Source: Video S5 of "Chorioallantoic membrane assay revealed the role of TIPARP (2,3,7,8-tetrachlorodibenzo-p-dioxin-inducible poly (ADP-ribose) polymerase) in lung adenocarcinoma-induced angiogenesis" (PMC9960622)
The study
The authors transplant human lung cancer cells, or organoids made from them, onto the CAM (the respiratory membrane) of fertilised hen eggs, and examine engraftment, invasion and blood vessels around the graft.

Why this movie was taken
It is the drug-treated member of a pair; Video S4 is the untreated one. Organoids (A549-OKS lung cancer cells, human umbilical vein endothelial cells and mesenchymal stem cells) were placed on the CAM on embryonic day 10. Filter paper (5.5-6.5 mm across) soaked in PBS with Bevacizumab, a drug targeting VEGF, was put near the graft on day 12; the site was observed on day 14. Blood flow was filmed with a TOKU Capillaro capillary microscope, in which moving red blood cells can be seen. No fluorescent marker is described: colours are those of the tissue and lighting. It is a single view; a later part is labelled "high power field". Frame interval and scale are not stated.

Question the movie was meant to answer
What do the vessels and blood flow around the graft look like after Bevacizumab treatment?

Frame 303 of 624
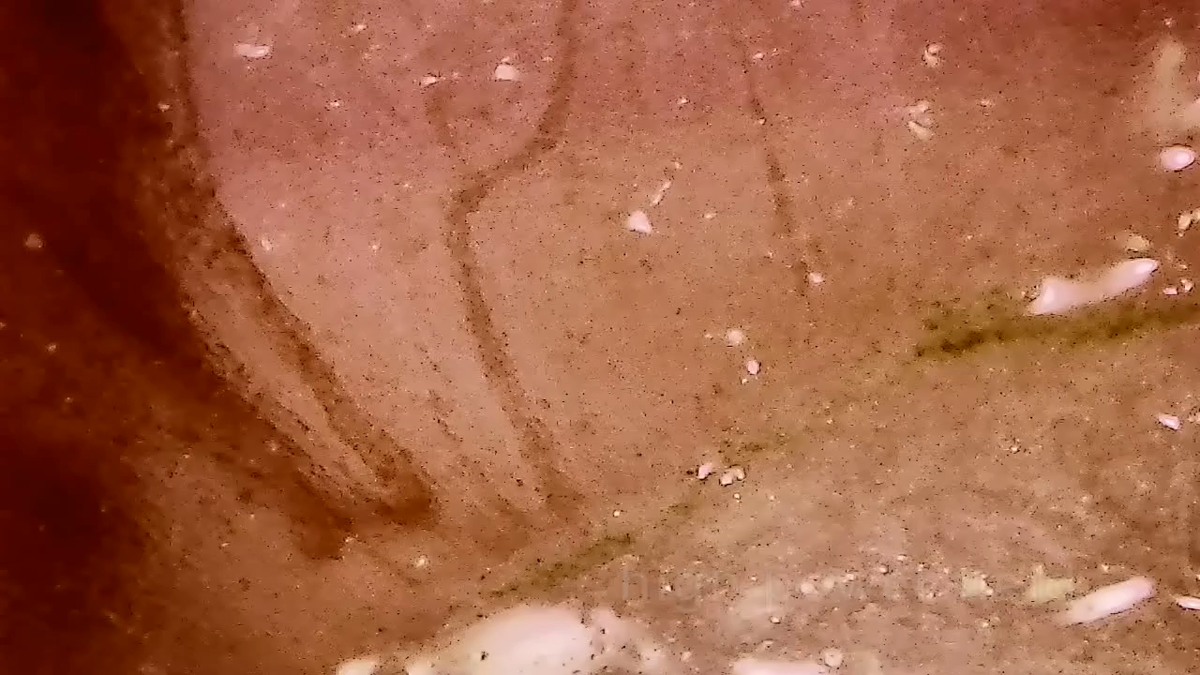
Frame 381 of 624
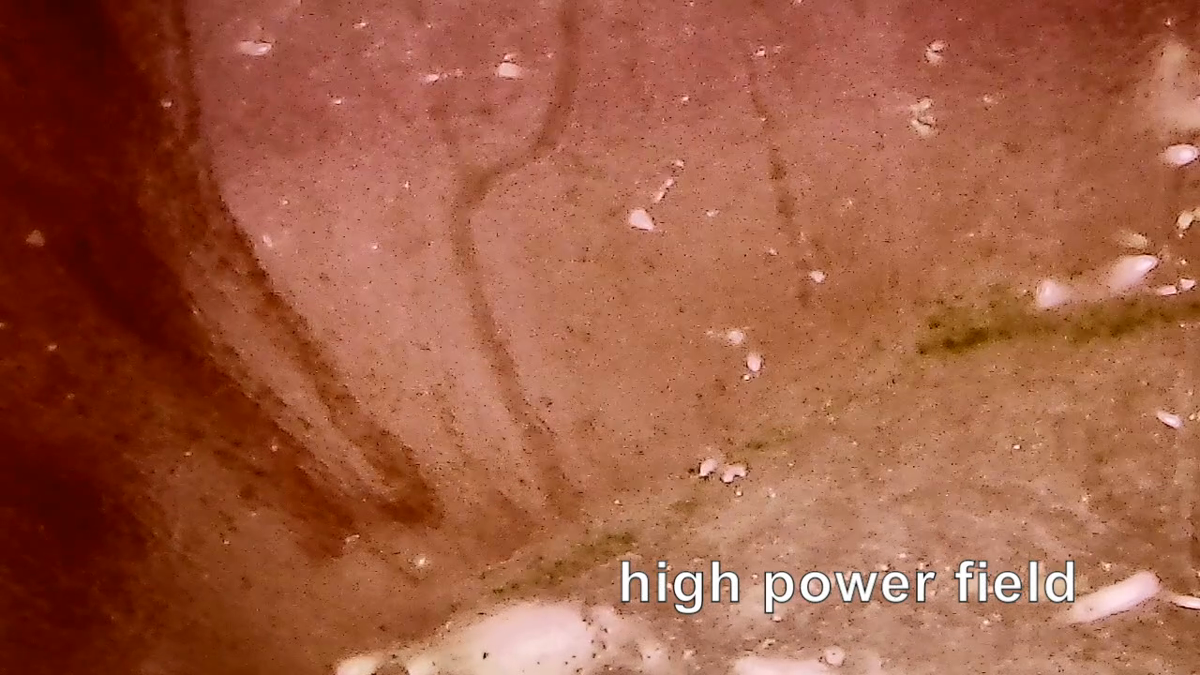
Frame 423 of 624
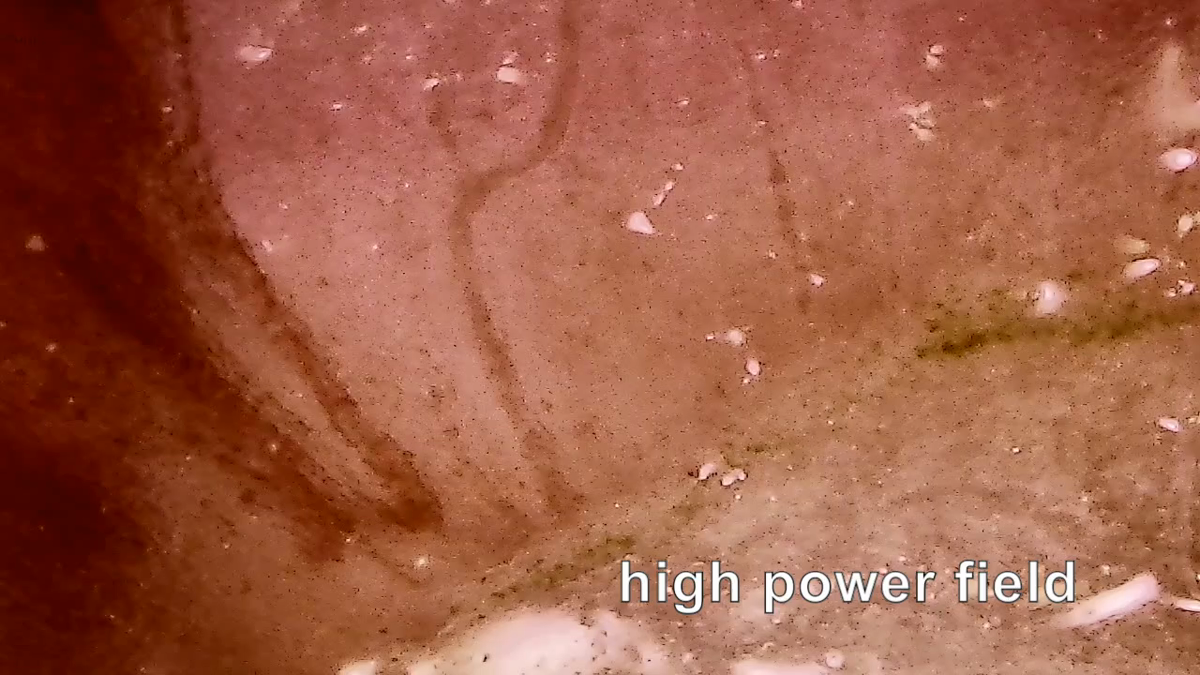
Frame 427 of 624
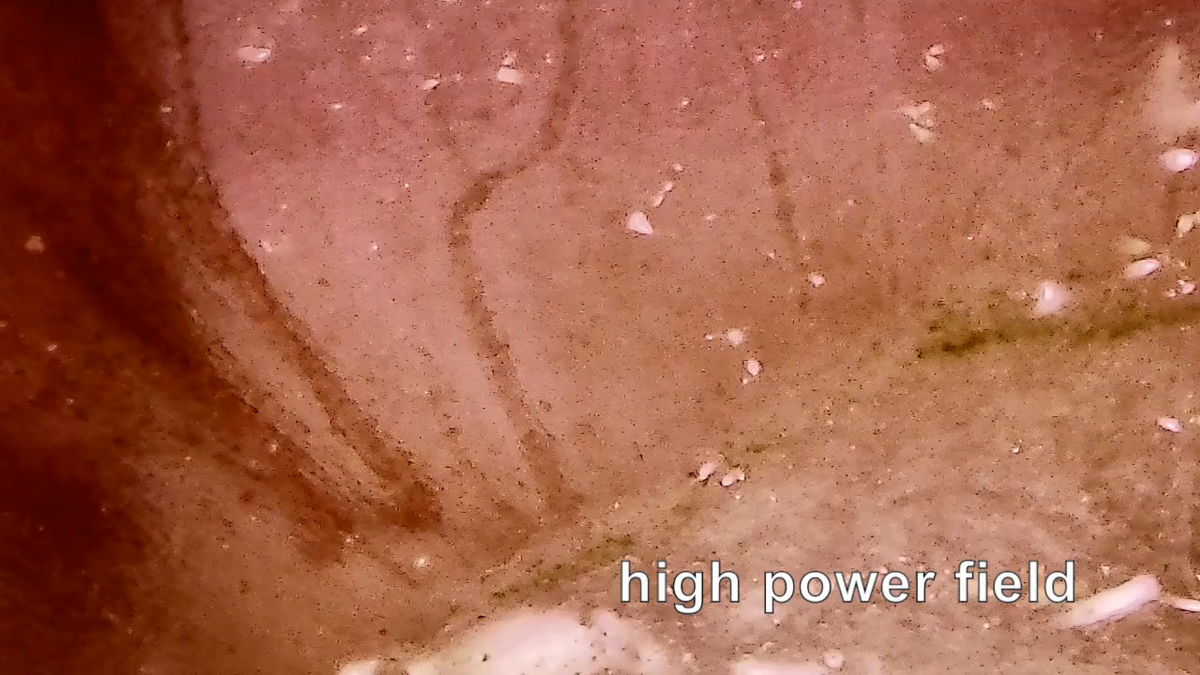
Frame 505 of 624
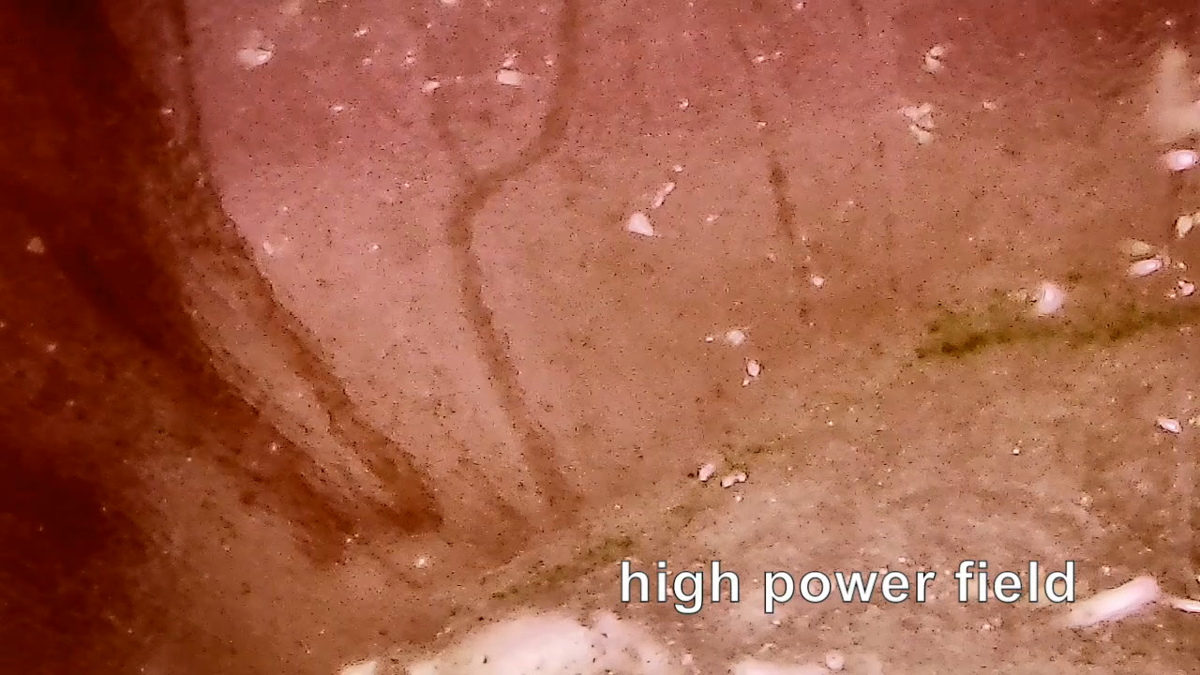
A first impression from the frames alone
The 20-frame flow rhythm may not be a normal heartbeat at normal playback. Earlier frame-by-frame notes record flow in the limb surging, and the side vessel fading and returning, about every 20 frames. A warm mid-incubation chick heart normally beats about 4-5 times per second (established), so one beat per 20 frames would need recording near 80-100 frames per second. At an ordinary video rate the beat would be several times too slow. Possible explanations (inference): slowed or high-speed video, bradycardia from cooling or stress once the egg is opened, aliasing of a faster beat, or a slower vascular rhythm. This decides whether the flow seen is physiological and whether treated and untreated eggs can be compared at all.

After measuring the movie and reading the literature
The 20-frame flow rhythm is probably the heartbeat
One small vessel, and the tissue around it, pulse about every 20 video frames beside the drug-treated graft, probably with the chick's heartbeat, but because the video speed is not given nobody can say whether that beat is normal or slow.

What cannot be tested comes first: no ECG or filmed heart, no capture rate in the text I read, no egg temperature and no original file. Cause and true speed are therefore inferred.

The first reader saw flow near a bevacizumab-treated graft surge about every 20 frames and doubted that this was a normal chick heartbeat. Half of the observation stands firmly. The small side vessel darkens and fades relative to its flanks every 19.9 file frames, and none of 500 noise surrogates did as well (visible). It is one of five vessel paths measured; the other four gave no significant rhythm of their own. The limb's activity peaks at 19.6 frames (p 0.056), but background strips peak weakly at 19.9 and 20.3, and red-cell speed could not be tracked, so a surge of limb flow is not shown. The field as a whole does pulse: sideways tissue movement at 20.5 frames and green brightness at 20.6, p 0.01. Only five or six cycles exist, and the low-power half shows no pulse.

Vessel filling, tissue movement and colour sharing one period suggest a heartbeat, and reading heartbeat from egg colour is established. A field pulse of some period appears in three of five other movies: S3 at about 15.5 frames throughout, S6 at 8.2-8.6 and S4 at 10.1 only in selected quiet windows, with other windows negative. S1 and S2 are unreadable. Pulse colour differs from lighting drift in S3 but not in S5, so lighting remains a rival.

The speed argument is partly right. In S3 and S4 each picture is stored twice while the caption fades at every file frame. If S5 is built likewise, a 60 fps file makes its beat about 175 per minute, within the published 160-300; a 30 fps file makes it about 88, clearly slow. Recording at 80-100 fps is thus not required. S6 favours 30 fps, because 60 would give 440 beats per minute; S3 and S5 favour 60.

If both pulses are cardiac, S5 and S6 differ about 2.5-fold and cannot both be normal at one playback rate: hearts or clip speeds differed. Cooling is a candidate: eggs lose 30-50 beats per minute in 20-30 minutes at room temperature. For the treated-untreated pair itself this is open, since S4 may share a 20-frame fundamental. One egg per movie supports no drug effect.

Verdict: observation partly confirmed, interpretation partly supported; an ordinary heartbeat, probably, in a movie with missing timing, and a caution against comparing flow between these films by eye.

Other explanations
(a) Lighting or camera exposure as the sole cause in S5: ~12%. For: brightness component is field-wide, lighting swings, only 1 of 5 vessel paths differs from its flanks, and in S5 the pulse and slow-drift colour ratios are alike (R/G 0.52, 0.49). Against: side vessel changes relative to flanks; tissue moves at the same period. In S3, pulse R/G 0.52-0.61 differs from drift 0.76-0.86.
(b) Aliasing of a faster beat: ~3%; 4-5 Hz lies below Nyquist even at 15 distinct pictures per second (7.5 Hz).
(c) Vasomotion or embryo movement: ~10%. Vasomotion is usually slower and local (established knowledge); intermittent flow in one side vessel could be local, but the field pulse is not.
(d) High-speed or slowed video: affects the clock rather than the rhythm. Repeated pictures (S3, S4) suggest a source slower than the timeline, but a clip slowed in editing could give the same, and different slowing would break comparison between movies.
(e) Real bradycardia from cooling or stress: about 45%, conditional on the unknown rate; no temperature recorded.
(f) Bevacizumab slowing the heart: not supported; one egg, and S3 without the drug is also slower than S6.
(g) S6 or S4 peaks are harmonics or flicker: unlikely as a harmonic in S6 low power (subharmonic 4 against 204 over background); open in S4, where activity at 20.2 is as strong as at 10.1. The S6 pulse is almost wholly common-mode (local excess 1.1-1.3), so flicker stays possible; its shift from 8.2 to 8.6 argues mildly against mains.

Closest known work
Nearest: PMC6891743 (opened): smartphone photoplethysmography of chick eggs at 30 fps; 232 bpm example on day 13, mean 206-231 bpm on days 11-19; 30-50 bpm drop after 20-30 min at room temperature. Same: heartbeat read from camera colour, and cooling effect. Differs: closed eggs, known rate, no graft.
PMC7472362 (opened): PPG of incubated eggs, documented range 160-300 bpm; cites image PPG through a 1 cm2 shell window (Youssef et al., not opened). Differs: no tumour, no capillary microscope.
PMC4189721 (not opened; cited within PMC6891743, 218-234 bpm).
Left as new: only the measured periods in these particular movies and the caution about comparing them.

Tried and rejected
Kymographs and cross-correlation along limb and kinked vessel: no usable cell speed.
Vessel-specific contrast in 4 of 5 paths: not significant.
Tile motion over whole segments: drift-dominated.
Green/red ratio did not remove lighting better than green alone; whole-segment tests of S1 (both halves), S2 (both), S4 low, S5 low and S6 (both) found no significant pulse, while S3 passed (p <0.01). S4 high gave a significant 29.9-frame peak at the band edge, read as drift or lighting.
Quiet windows: S6 low 3-95 (p <0.004), 95-185 (p 0.04), 235-297 (p 0.013), S6 high 307-395 (p <0.004), S4 high 307-420 (p <0.004); against: S6 high 515-595 (27.0, p 0.66), S4 low 3-85 (26.9, p 0.74), S4 low 170-297 only p 0.083, S2 low both windows (p 0.77-0.82).
A check read S2 (18.2) and S1 (22.4) at imposed bands; not significant elsewhere, not used.
No original movie file in the sandbox; Capillaro frame-rate search found nothing usable.

